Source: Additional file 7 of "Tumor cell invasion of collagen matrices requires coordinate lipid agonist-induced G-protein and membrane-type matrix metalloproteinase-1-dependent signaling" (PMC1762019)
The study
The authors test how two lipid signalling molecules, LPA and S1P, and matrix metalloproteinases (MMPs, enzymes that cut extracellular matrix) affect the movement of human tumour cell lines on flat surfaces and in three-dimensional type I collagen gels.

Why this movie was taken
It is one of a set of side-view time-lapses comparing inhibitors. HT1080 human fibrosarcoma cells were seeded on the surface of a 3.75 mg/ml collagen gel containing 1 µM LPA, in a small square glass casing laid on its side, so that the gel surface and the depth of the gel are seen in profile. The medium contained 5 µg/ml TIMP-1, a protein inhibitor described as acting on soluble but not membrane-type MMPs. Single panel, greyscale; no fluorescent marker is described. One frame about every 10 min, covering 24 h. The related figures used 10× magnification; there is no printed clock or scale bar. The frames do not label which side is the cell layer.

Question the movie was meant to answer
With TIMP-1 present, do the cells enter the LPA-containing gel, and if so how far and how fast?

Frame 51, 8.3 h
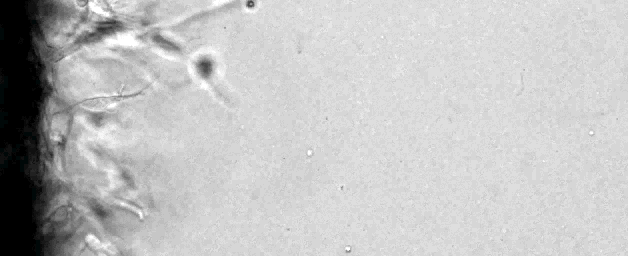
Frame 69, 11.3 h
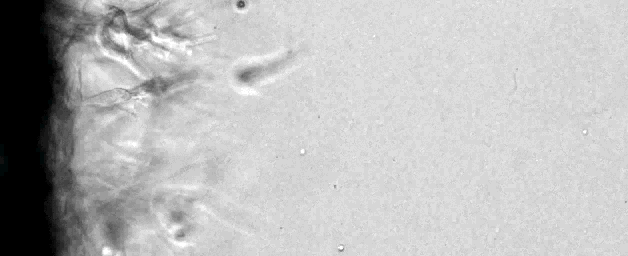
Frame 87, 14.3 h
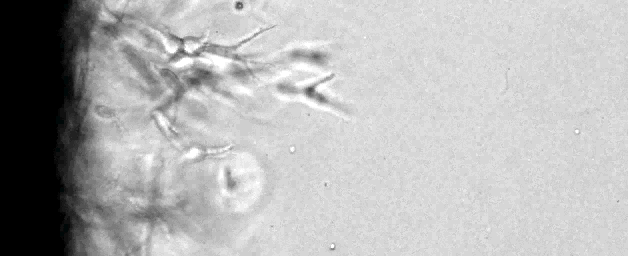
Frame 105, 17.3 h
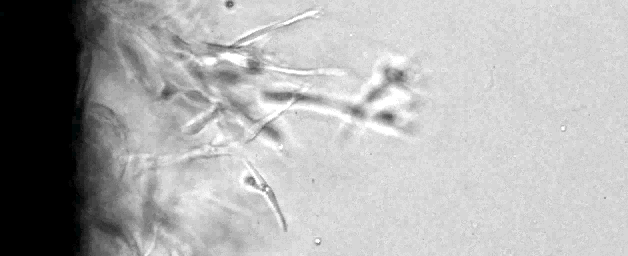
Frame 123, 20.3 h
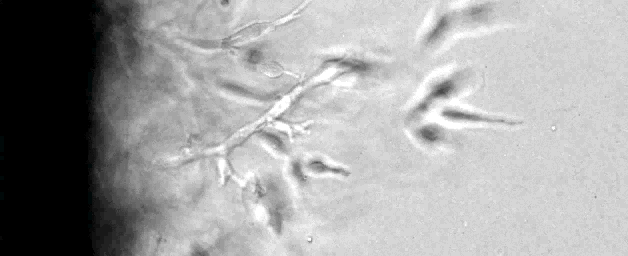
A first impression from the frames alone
A structure next to the surface stays put while the dark edge sweeps up to it and the gel specks move toward it. Seen: a line parallel to the surface, present from about 10.8-11.3 h, stays almost in place until about 17.7 h, shifting at most a few sheet pixels inward. Meanwhile the dark edge advances until it nearly touches it, and the nearest bright speck ahead moves toward it by about 18 sheet pixels up to 17 h. Inference: the advancing edge is spreading opacity, not surface material carried inward. If the line is anchored in collagen, the distance between it and the speck shortens by roughly a tenth, which is compaction and not rigid sliding of the whole gel. This weakens the notes' preferred sliding explanation. Main caveat: the line seems to be a cell process, which could hold its place by crawling or by attaching to glass.

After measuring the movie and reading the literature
Gel shifts toward cells; one speck lags
In one 24-hour side view of tumour cells entering a collagen gel, the "fixed line" is a cell extension and not a marker in the gel; embedded specks mostly slide together toward the cells, and only one of them, the nearest to the invading cells, clearly falls behind.

Two tests this claim needs could not be run: no mark on the glass separates gel sliding from drift, and no specks survive in the dark zone beside the surface. A third went partly against it: one speck near the cells did not lag.

The first reader saw a thin line near the gel surface hold its place while darkness closed on it and specks approached, and inferred spreading opacity plus compaction.

The line is real but a poor anchor. It drifts inward by about 8 px between frames 70 and 106. It appears within about two frames beside a cell, joins that cell's thread, and a cell later sits at its foot. It is almost certainly a cell process, which meets the reader's own refutation condition. The edge does close on it, from about 22 px to 1 px, at one chosen grey level.

That the edge is spreading opacity is well supported. In the LPA movie it advances about 79 px by frame 107 while specks ahead move about 3 px. The cause, probably cells stacking out of focus, is inferred.

The specks mostly share one motion. By frame 66 they had moved 50 px at x=300 and 40 px at x=620 toward the surface: a large common translation with about 3% stretch, not compaction, at depth. The TIMP-3 movie shows near-uniform 60 px translation with little invasion; LPA and GM6001 movies barely move. So the shift does not track invasion, and sliding or drift remains the simplest account of it.

Local shortening rests on one speck. The dark speck at the upper border moved with the gel for 40 frames, then slowed to 0.40 px per frame in frames 72-107 while deeper ones moved at about 0.65-0.71. Its gap to a speck only 35 rows away fell from 132.3 to 121.6 px, and the next gap deeper changed by 0.5 px. Drift cannot do that. But cell processes touch this speck, another speck (b351) kept pace to frame 107, and gap closing ended after frame 115. Specks 383 and 389 almost stop after frame 115, when deep motion is also ending. I put real gel shortening at 45%; a cell holding the speck is nearly as likely.

The passages and Figures 3, 9 and 13 I checked report invasion only. Pull at depth with a compressed rim is known for spheroids: PMC4896628 shows both motions in kymographs. At best this is a weak new case of it. Beads at several depths and a mark on the glass would decide.

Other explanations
A. Line anchored in collagen, so line-speck shortening is gel strain: about 7%. For: gap falls 14%. Against: new, cell-connected, itself drifts +8 px.
B. Pure rigid sliding or drift explains every speck: about 20%. For: large common term, S8. Against: dark-d421 gap falls 10.7 px over f72-107 while d421-sq558 changes 0.5 px.
C. The dark speck is held or pushed by a cell process, or lies in another layer: about 40%. For: single speck at the image border; a process tip reaches it about f50-58 and again f92-96, and cells pass below it from f76; b351 kept pace. Against: it moved with the gel for 40 frames, so it is not fixed to glass; 383 and 389 later stall.
D. Surface material carried inward makes the dark edge: about 20%. Against: S1. Not excluded, since near-surface gel cannot be tracked.
E. Shear or rotation rather than shortening along depth: about 10%. For: dark and b389 are on opposite image borders. Against: same result with d421, 35 rows away.

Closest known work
Nearest: PMC4896628 (opened): CT26 tumour spheroids in collagen I; kymographs show collagen pushed outward beside the spheroid and pulled inward about 30 um away, compression near and stretch beyond, starting before invasion. Same: pull at depth plus a compressed near zone. Left as new: only the setting (flat HT1080 layer, LPA with TIMP-1) and a lag timed with the front, in one speck.
PMC11069407 (opened): glioblastoma spheroids; inward far gel, compressed zone at the surface.
PMC3382645 (opened): smooth muscle cells haul in and compact collagen up to 200 um away.
PMC7854660 (opened): collagen contracts toward spheroids; displacement near the cell boundary is called unreliable.
PMC3316584 (opened): single carcinoma cells contract collagen.
No hit seen in six searches measured HT1080 side-view gel displacement.

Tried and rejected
Against or not used: b351 kept pace to f107. S8 speck (118,98) lagged about 12 px by patch tracking at f107 but only about 4 px by centroid at f90 and was then lost. S2 specks near the surface moved slightly more, not less, than deep ones (-3 vs -2 px). Gap closing stopped at f115-125.
Fixed-pattern correlation: broad weak peak, says nothing about the stage. Windowed patch tracking: contaminated by cells at x<240 after f66. Template tracks that jumped to cells replaced by centroids and reseeding; b351 jumped between f100 and f135, so its f107 value is from the template track. A texture front detector was erratic and dropped, so front arrival is judged by eye. A first centroid script failed.

